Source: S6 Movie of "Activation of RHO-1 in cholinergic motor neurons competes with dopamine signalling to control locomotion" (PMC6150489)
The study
The authors use C. elegans worms that express a constitutively active form of the small GTPase RHO-1 (G14V) in cholinergic neurons from the unc-17 promoter (called nRHO-1*), combine this with mutations in dopamine genes, and measure body curvature and the ability to disperse across a plate.

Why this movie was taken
It is the representative locomotion recording for the triple strain nRHO-1*;dat-1(ok157);cat-2(e1112). dat-1 encodes the dopamine re-uptake transporter and ok157 removes its function; cat-2 encodes tyrosine hydroxylase, needed to make dopamine. One panel, plain transmitted light, no fluorescent signal shown. For curvature measurements, one-day-old adults were followed singly with Worm Tracker 2.0.4 on plates with an OP50 bacterial lawn; the movie probably comes from this set-up, so the background may shift as the worm is followed. There is no printed clock or scale bar; the frame interval is not stated, and about half of the frames are duplicates.

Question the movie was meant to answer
How does a worm of this genotype move, and what shape does its body take while moving?

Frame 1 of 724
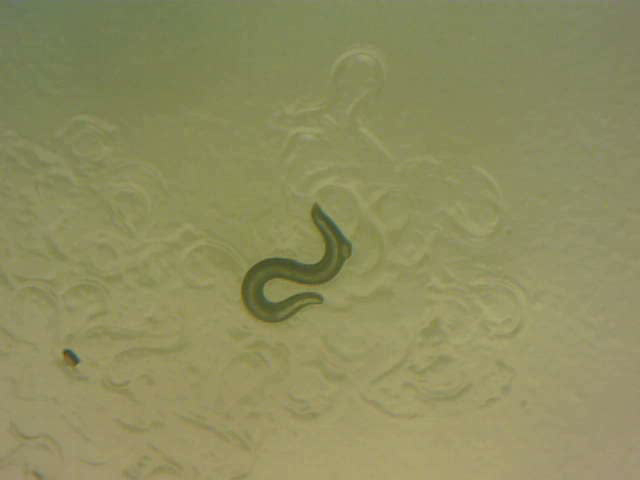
A C. elegans adult crawls on its side by passing dorsoventral bends along its body. Cholinergic motor neurons excite body-wall muscle on one side, while GABAergic neurons relax the opposite side, and stretch feedback helps carry each bend along. In other work, RHO-1 in cholinergic neurons promotes acetylcholine release, partly by inhibiting the diacylglycerol kinase DGK-1, so constitutively active RHO-1 should over-drive these muscles. Dopamine acts extrasynaptically on motor circuits and slows worms on food. Losing DAT-1 should leave released dopamine active for longer, but without CAT-2 dopamine synthesis is severely reduced, leaving little to accumulate. The triple strain therefore tests whether any effect of losing the transporter on nRHO-1* movement depends on dopamine.

Here the worm holds deep, alternating bends: one nearly doubles the body back on itself, and an opposite bend follows toward the tapered end. This fits strong muscle drive, though one posture cannot show whether the bends are travelling. The blunter, paler end is probably the head. A small bulge on the body near the tapered end could be protruding tissue or an adhering egg. Looped grooves in the surrounding lawn suggest earlier tightly curved crawling, probably by this animal, so it can propel itself; its speed and direction remain unknown.

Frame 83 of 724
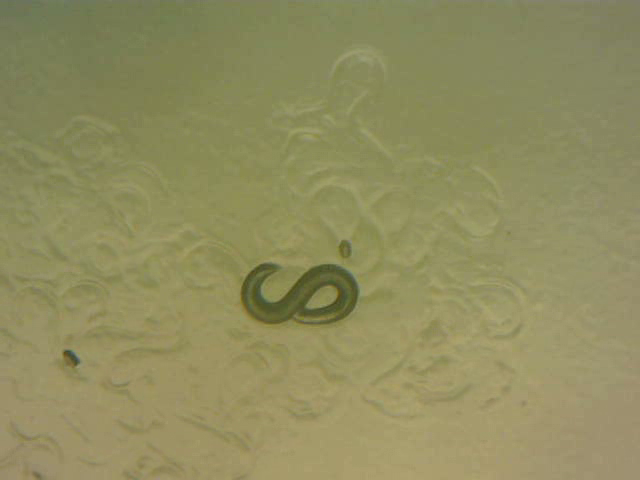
The worm is crawling forward, but its bends are so deep that its route folds over its own body. The paler end leads, confirming it as the head. It closes a loop against the trunk, pokes out past it, then sweeps back and curls the opposite way, leaving a figure-eight. Meanwhile the tail slides along the path behind the midbody while the first bend stays nearly fixed on the plate. That bend has therefore passed backward along the body, so excitation still propagates and alternates between the two sides. Bend depth is what is exaggerated, probably through excess cholinergic drive from active RHO-1, persisting with DAT-1 lost and dopamine synthesis impaired; without the other strains, dopamine's contribution cannot be judged.

The body ends close to where it started, showing how coiling limits dispersal. The bulge noted earlier was not attached tissue: it stays put as the tail withdraws, probably an egg lying on the lawn.

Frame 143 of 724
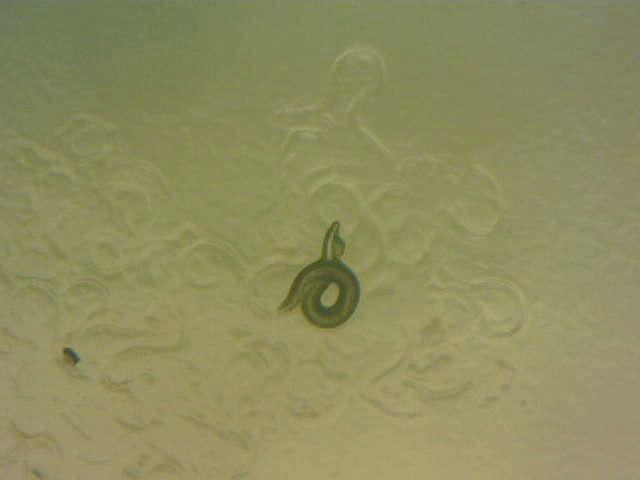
The worm keeps crawling forward and closes a second deep loop, this time bending toward the side opposite its first. The pale head end turns along the inside of the loop, reaches the trunk, passes across it and emerges on the far side. Meanwhile the tail slides on along the body's path by roughly 30% of a body length, and its hook straightens. The loop stays almost in place while the body slides through it and rounds up, so the earlier bend has run off toward the tail and the new one is following it backward.

In other work, B-type cholinergic motor neurons drive forward crawling, with opposing muscles alternating along the body. Both dorsal and ventral B-type neurons express unc-17, so active RHO-1 should be present in each, which fits deep bends to both sides.

Once free, the head swings one way against the egg-like object and then back, straightening rather than spiralling on. Crossing its own trunk therefore does not trap the animal, although the exaggerated bend has turned its path back over itself.

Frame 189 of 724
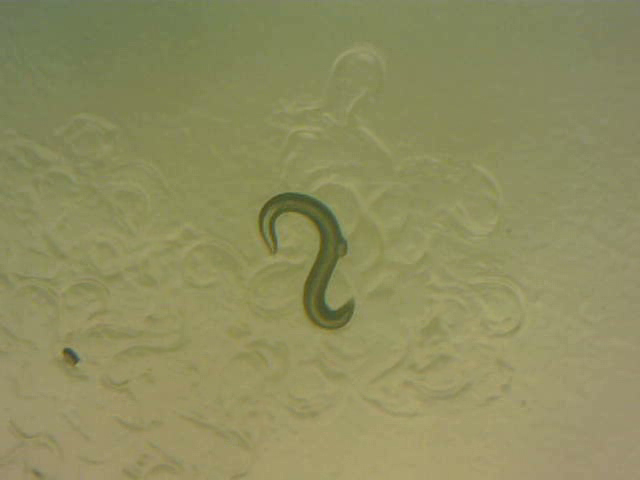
The worm unwinds by crawling forward out of its own loop, still passing bends from head to tail. The body slides through the loop, which stays almost fixed on the plate until the tail slips free and leaves a hook. Meanwhile the head end curls to the opposite side, so the coil opens into a deep S. The tail has moved a bit less than half a body length along its track. Excess cholinergic drive would probably deepen bends without abolishing the alternation between opposing muscles, which fits this posture.

The leading tip swings repeatedly before settling into its bend. Such swings are typical of the head, whose muscles have dedicated motor neurons, and the pale central stripe could mark the pharynx. The swings are quick while the body behind advances steadily, so the head probably alternates faster than the travelling wave. The worm can escape a loop by crawling out of it, but its new hook already turns progress back on itself.

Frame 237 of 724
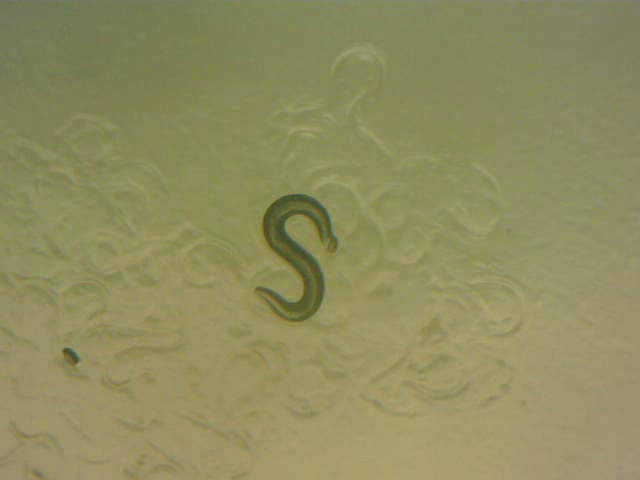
The worm keeps crawling forward, carrying a deep bend backward along its body and starting the opposite bend in front. The upper bend stays almost fixed on the plate while the body slides through it, so it passes from the leading half to the trailing half. The head closes the loop, crosses the withdrawing tail and then curls the other way, restoring a deep S.

The tail has now drawn back to the egg-like object that lay beside midbody, so the worm has advanced nearly half its length along its track. The passing body has nudged that object by roughly 5% of a body length, so it is a loose object on the lawn. Yet the worm occupies almost the same patch. Wave propagation therefore works, and excessive bend depth is what wastes the travel, probably through strong cholinergic drive.

Brushing against its own body causes no visible reversal: the head slides past and the next half-wave begins. Each half-wave so far has alternated sides and brought the head across the body, as expected if both dorsal and ventral muscles are over-excited in turn.

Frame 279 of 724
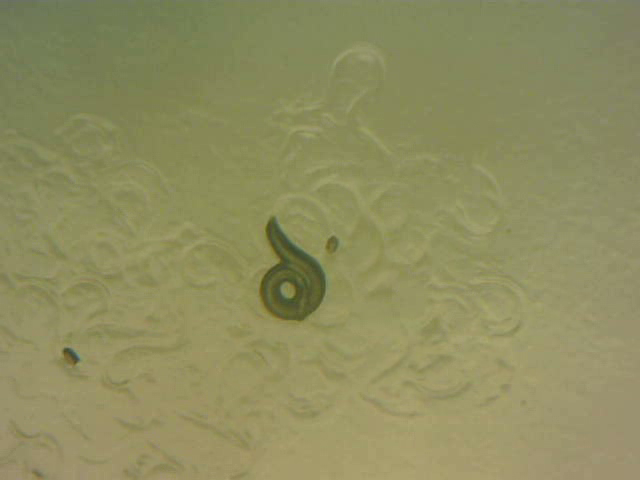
The worm keeps crawling with the same end leading, but this time the leading end holds its bend to one side and spirals into its own trunk. Its tip meets the trunk, turns along the inside of the loop, and finally overlaps the trunk near the loop's outer edge, completing more than a full turn as the central gap shrinks. Meanwhile the upper bend runs off the trailing end, which leaves the egg-like object, advances about a third of a body length and straightens. The wave therefore still propagates backward, but no opposite bend is visible at the front. The trailing end slows as the coil tightens, perhaps because the bodies obstruct each other.

Excess acetylcholine release onto one side's muscles could probably prolong the bend and outweigh the switch to the opposite side; a deliberate omega-like turn is an alternative. The paler leading end and trailing end dark almost to its tip, as expected where intestine nearly reaches the tail, further favour forward crawling.

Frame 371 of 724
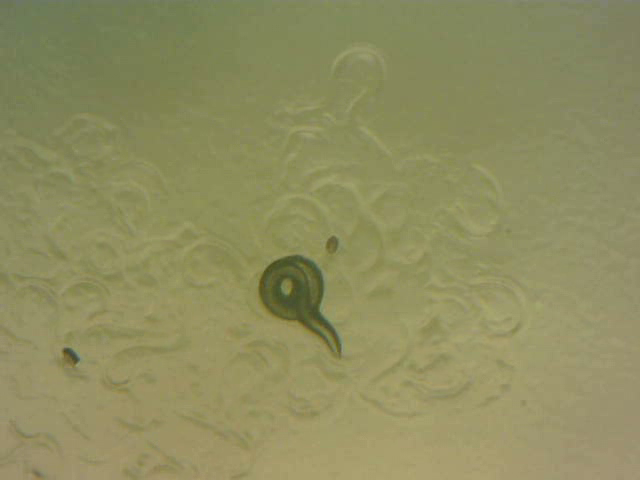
The worm now carries a bend to one side along nearly its whole body, stalls as a closed coil, and then breaks out head first. The bend reaches the trailing end, which had been straight and now curls over the top of the coil, while the leading tip presses on across the opposite side of the loop. A crawling worm normally contracts opposite sides at different points along its body; here almost all the visible body curves one way, probably because strong cholinergic excitation prolongs the bend before the opposing side takes over.

The head is not silent during the stall: its tip flicks repeatedly between the inside of the coil and the outer edge while the body holds its shape. It then swings out and extends beyond the trunk, straightening and bending slightly the other way. Motor neurons for the opposite side can therefore still take over, so the coil is not a lasting paralysis. An omega-like turn remains possible, though no reversal preceded it and the coil closes more than such turns usually do. The emerging tip's pale central stripe would fit a pharynx. The coil stays in the same patch of lawn, so this episode yields little dispersal.

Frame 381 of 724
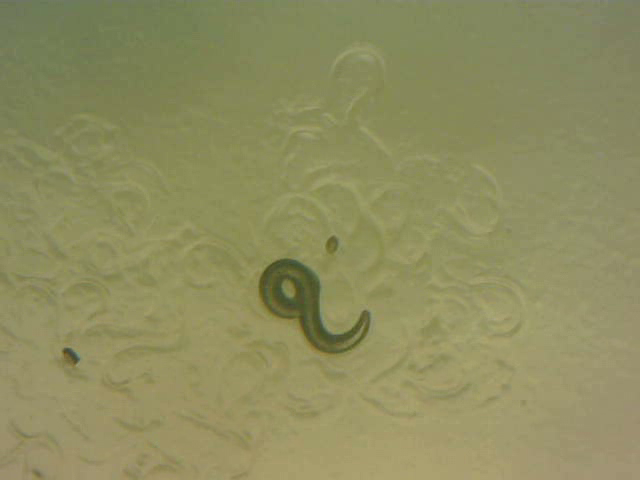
The worm has switched muscle drive to the side opposite the coil and is crawling out head first. The leading tip, at first still hooked slightly in the coil's direction, swings the other way. That new bend then deepens and occupies more of the emerging front, which turns back alongside the trunk. Meanwhile the body slides through the almost fixed loop, and the overlapping strand on its outer edge disappears as the rear is drawn along. The animal is therefore advancing, not merely waving its head.

Alternation thus recovers quickly once the head is free. Head motor neurons such as the SMDs, which are also cholinergic, probably start the new bend, and stretch feedback onto B-type neurons could pass it backward. Over-driven cholinergic neurons should also excite the GABAergic neurons that relax opposing muscle, which could explain why very deep bends coexist with ordered switching. The rear remains looped, so front and rear now bend in opposite directions, and the new hook is already turning progress aside.

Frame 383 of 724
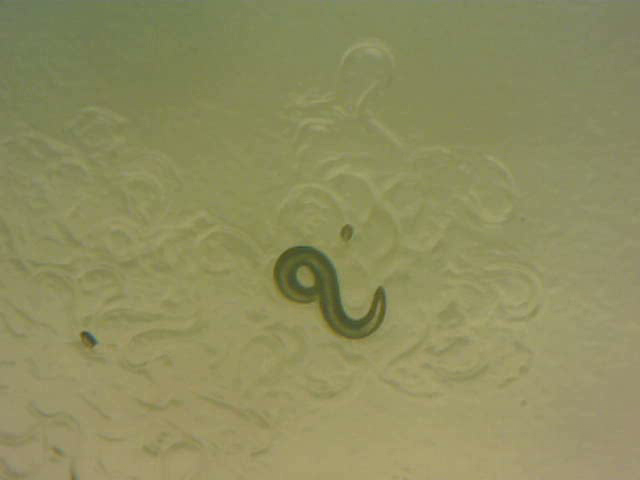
The worm keeps advancing and deepens the bend opposite to its earlier coil. Measured against the egg-like object, which shifts with the tracking camera, the leading tip gains only a few percent of body length, but it turns from pointing away from the trunk to running nearly parallel to it. The rear loop hardly moves on the plate and its central gap widens slightly, so the coil may be starting to relax while the rear still bends the other way.

Muscles on the new side are therefore still contracting near the head and have not yet yielded to their opponents, probably under strong excitation from head and B-type motor neurons. So short a step cannot show whether this bend lasts unusually long. The tip's persistent pale stripe remains compatible with a pharynx, but does not settle head identity.

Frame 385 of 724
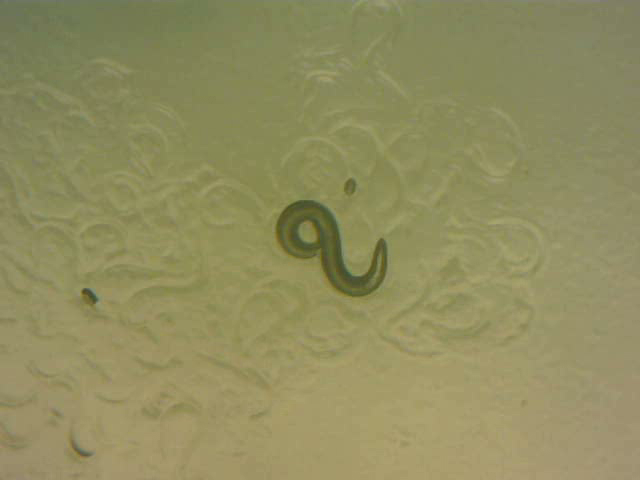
The worm largely holds its deep S, with muscle on one side contracted near the head and muscle on the opposite side still contracted around the rear loop. Almost all the apparent displacement is the tracking camera, because the egg-like object moves with the worm. Relative to that object, the leading tip shifts by only a percent or two of body length and tilts slightly toward the trunk, narrowing the hook, while the gap in the rear loop is at most slightly wider.

The front has therefore not begun the next opposite bend, nor has the rear slid free. Muscle drive on the front's current side probably remains strong, and stretch feedback would be expected to switch sides only later. A brief pause in propulsion is equally possible. This short interval cannot distinguish an abnormally prolonged bend from an ordinary moment within a slow, deep body wave.

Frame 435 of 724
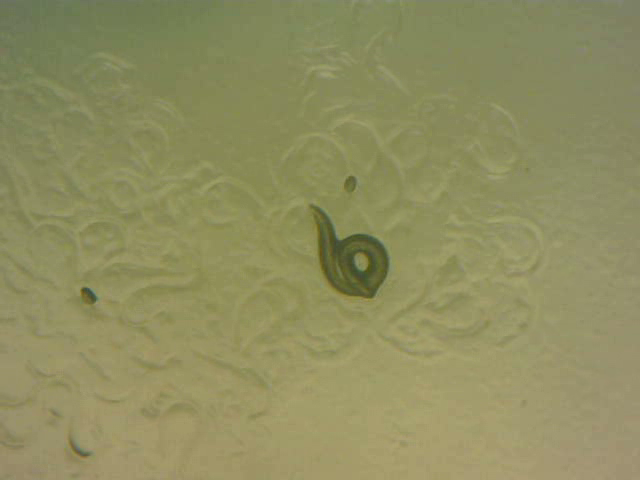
The worm drives the new bend past a normal half-wave and coils again, this time toward the opposite side from its earlier closed coil. After the brief lull, the leading end curls on in the same direction, meets the trunk, turns along the inside of the loop and crosses over the trunk until its tip shows at the outer edge. The old rear bend meanwhile slides off the trailing end, which straightens, so excitation still travels backward. Progress is fast until the loop closes, then slows as it tightens.

Both dorsal and ventral muscles can therefore be over-contracted in turn, assuming the animal has not rolled over. This weakens the omega-turn explanation, since in other work those turns are mostly ventral, and fits excess acetylcholine release from motor neurons serving both sides. The front again shows no counter-bend, probably because the contracting side yields late. The worm crawls actively yet stays beside the egg-like object, so coiling again costs it dispersal.

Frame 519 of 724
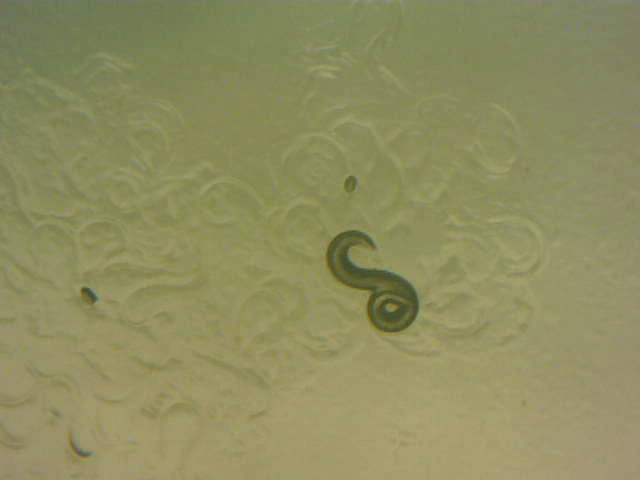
The worm first lets this coil fill almost its whole body, then releases it by switching muscle drive to the other side, and over-contracts that side too. The tail, which had trailed straight, is drawn in until it curls round the outside of the loop, so the bend has travelled backward while the head pushes out beyond the trunk. Once clear, the head begins the opposite bend and keeps curling until it meets the body and turns along the inside of a new, smaller loop. The old loop stays almost fixed on the plate while the trunk slides through it, opening into a hook at the sharply tapered tail.

Closed loops have now alternated sides again without a visible reversal, so they look more like exaggerated half-waves of forward crawling than omega turns, which in other work usually follow long reversals (PMC3614513). The head's oscillator and wave propagation evidently still work; probably, excess acetylcholine release makes each contraction too strong or too slow to yield. Contact with the trunk might also delay switching. The new loop forms right beside the old one, so a full cycle of bending yields little dispersal.

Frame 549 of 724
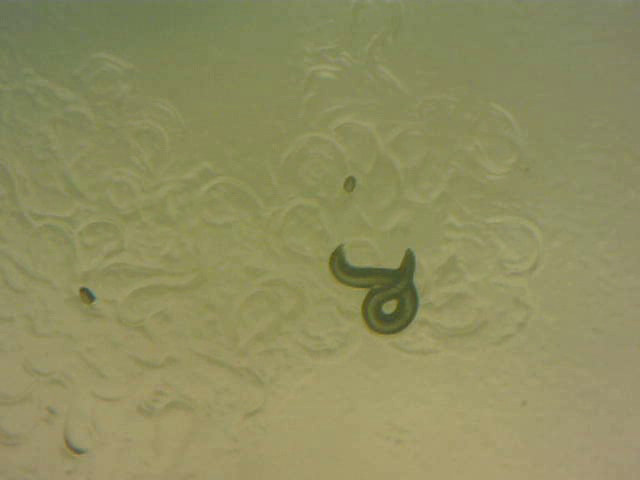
The worm escapes this coil by releasing the contracted side at its front while the head is still enclosed by its own trunk. The leading end had been following the inside of the loop. It abruptly straightens, swings outward and crosses the trunk, stalls briefly, then pushes farther out and begins to lean toward the opposite side. This weakens the idea that touching the trunk delays switching; here the head motor circuit, probably including the cholinergic SMD neurons, reduces the bend despite contact.

The body keeps propelling itself meanwhile. Its loop stays almost fixed on the lawn and opens slightly, while the trailing hook unwinds as the tail slides along its track. Front and rear therefore again bend opposite to the deep loop between them, as in a forward wave of exaggerated amplitude. This side yields before the bend fills the whole body, unlike the first closed coil, so contraction length varies between cycles despite constitutively active RHO-1.

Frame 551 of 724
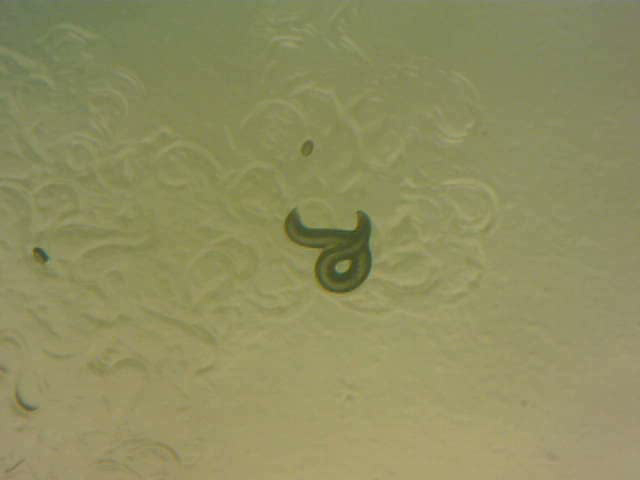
The worm's freed head tip bends to the side opposite its loop: the tip, which stood almost straight out beyond the trunk with only a slight lean, curls into a small hook. Muscles on the new side are therefore contracting at the very front, probably driven by cholinergic head neurons such as SMD and RMD while GABAergic inhibition relaxes the other side.

Most of the apparent displacement is the tracking camera. Relative to the egg-like object, the tip moves only about 2% of body length, and the loop and trailing hook hardly shift, so bending at the front outpaces propulsion here. The body behind still holds the previous bend, as expected if the head's muscles can move independently of the body wave. The head has swung both ways before settling in earlier cycles, so this hook may be a brief swing or the start of the next half-wave; the interval is too short to tell.

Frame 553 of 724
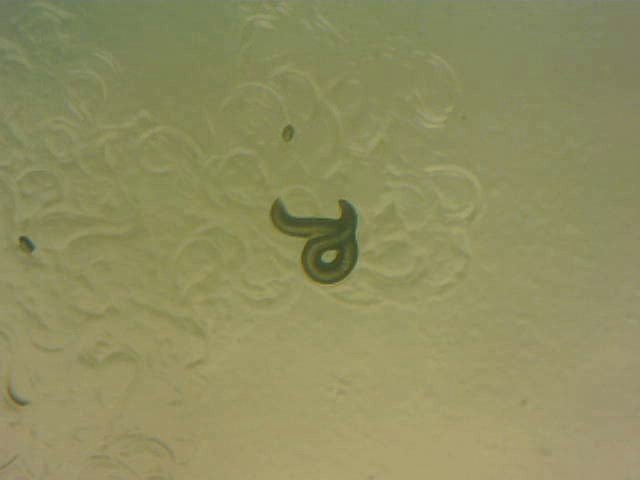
The worm's head keeps its small hook toward the newly recruited side: the freed front curls, at most, slightly farther, its tip now pointing more clearly across toward the trailing end. The deep loop behind keeps its opposite bend and its central gap barely changes, so neither the body's bend nor its position has moved detectably along the track. Most of the apparent displacement is again the tracking camera, whose motion shears the image, so changes of a percent or so of body length, including any slight unwinding of the trailing hook, cannot be trusted.

Holding the hook over a second short step does not separate a developing half-wave from a head swing, because swings earlier in the movie also lasted this long. Head neurons such as SMD probably sustain this contraction, while midbody motor neurons, also probably over-driven by active RHO-1, still hold the previous bend.

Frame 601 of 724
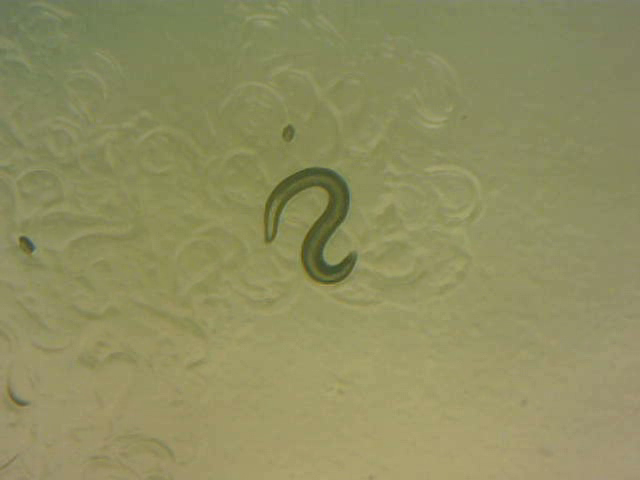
The worm turns its head bend into a travelling half-wave and unwinds into an open S without coiling again. The hook seen just before is first abolished as the head straightens, so that hook was a head swing rather than steady bend growth. The front then curls to the same side again, farther back along the body. Against the egg-like object, the worm advances roughly 40% of its length, and its trailing end slides through the almost fixed loop until only a hook remains. The loop's bend has therefore passed backward.

As the leading tip curls back toward the trunk, it swings outward, nearly straightening the front, then bends again to the same side. This widens the bend and keeps the loop open. Head motor neurons, probably including SMD and RMD, can thus interrupt a contraction before it closes a coil, so coiling is not obligatory despite active RHO-1. The leading tip's pale stripe again fits a pharynx, supporting forward crawling.

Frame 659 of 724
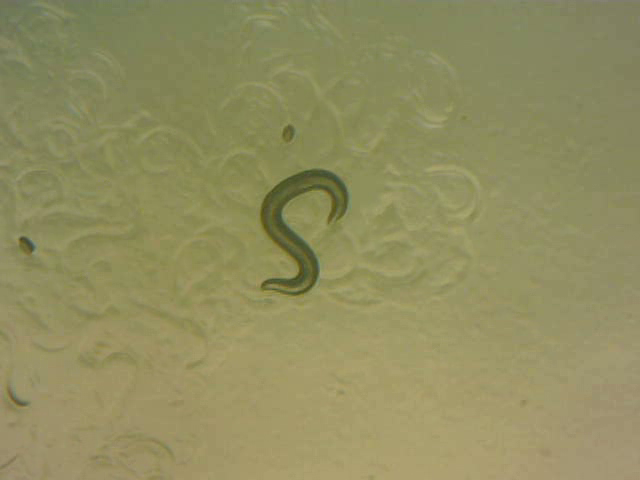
The worm completes another forward half-wave without spiralling into a coil. Its leading end first hooks toward the trunk, then largely straightens as it meets the withdrawing tail. Progress slows briefly before the front slides past and curls to the opposite side, restoring a deep S. The upper bend stays almost fixed on the plate while roughly 40% of the body slides through it, passing that bend toward the trailing end.

Head motor neurons, probably including SMD and RMD, thus end one contraction and start its opponent near self-contact; whether touch prompts the switch is unknown. Together with the preceding half-wave, this shows that excess cholinergic drive can leave bends deep yet ordered, with coiling intermittent. Still, the route folds back beside the same patch of lawn.

The leading end's pale, pharynx-like stripe and the trailing end's dark, sharply tapered tip strengthen the forward-crawling interpretation.

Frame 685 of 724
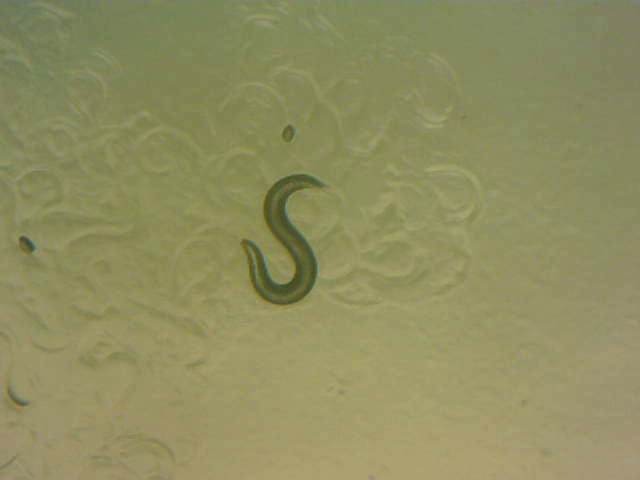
The worm keeps crawling forward and deepens the bend set at its front into a broad U, without closing a coil. Relative to the stationary egg-like object, roughly a fifth of its length slides through the nearly fixed upper bend. The tail draws out of that bend, leaving a fresh curved groove like those across the lawn. This supports the earlier reading that the looped tracks come from this kind of crawling.

The bend does not grow smoothly. The leading tip flicks outward, back, and slightly outward again while the bend behind it keeps rounding up. Head muscles therefore seem to alternate faster than the body wave, probably through SMD and RMD neurons, while over-driven B-type motor neurons sustain the slower, deeper contraction behind them. The last outward tilt leaves the front roughly alongside the trunk rather than spiralling into it. Whether the loop will close is still open, but the heading has already turned back, again limiting dispersal.

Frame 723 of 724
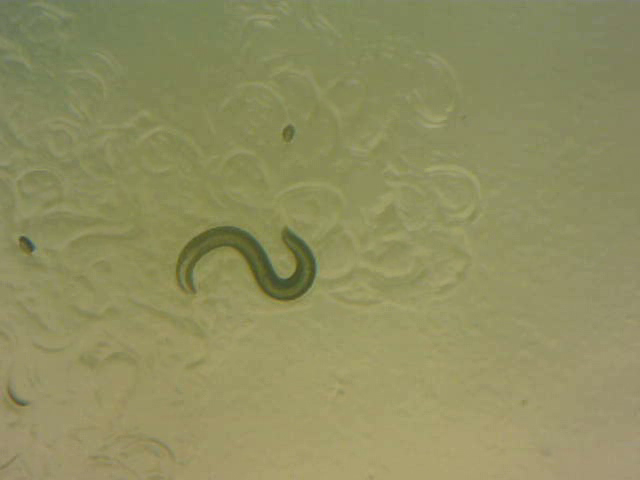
The worm ends the movie crawling forward through another deep half-wave, and the U left open in the last note does not close. Its head swings outward from beside the trunk, first straightening the front, then bending it to the opposite side; after one brief outward flick, that bend broadens and hooks back. The U stays nearly fixed while roughly 30% of the body slides through it, passing from the front half to the rear, as the previous bend runs off the tail and leaves a curved groove.

Head motor neurons, probably SMD and RMD, thus release one side before it coils, and B-type neurons probably carry the new bend backward. The pale pharynx-like stripe at the front and dark tail fit forward crawling.

Overall, this animal alternates sides and propagates waves, but exaggerated bends and intermittent coils waste much of its travel. That fits strong cholinergic drive from active RHO-1. In the companion recordings, a nRHO-1* worm coils just as tightly, whereas a nRHO-1*;dat-1 worm is more extended and does not coil. The tight bends here therefore suggest that losing dat-1 cannot soften nRHO-1* movement when dopamine synthesis is impaired, though each genotype is represented by one worm.

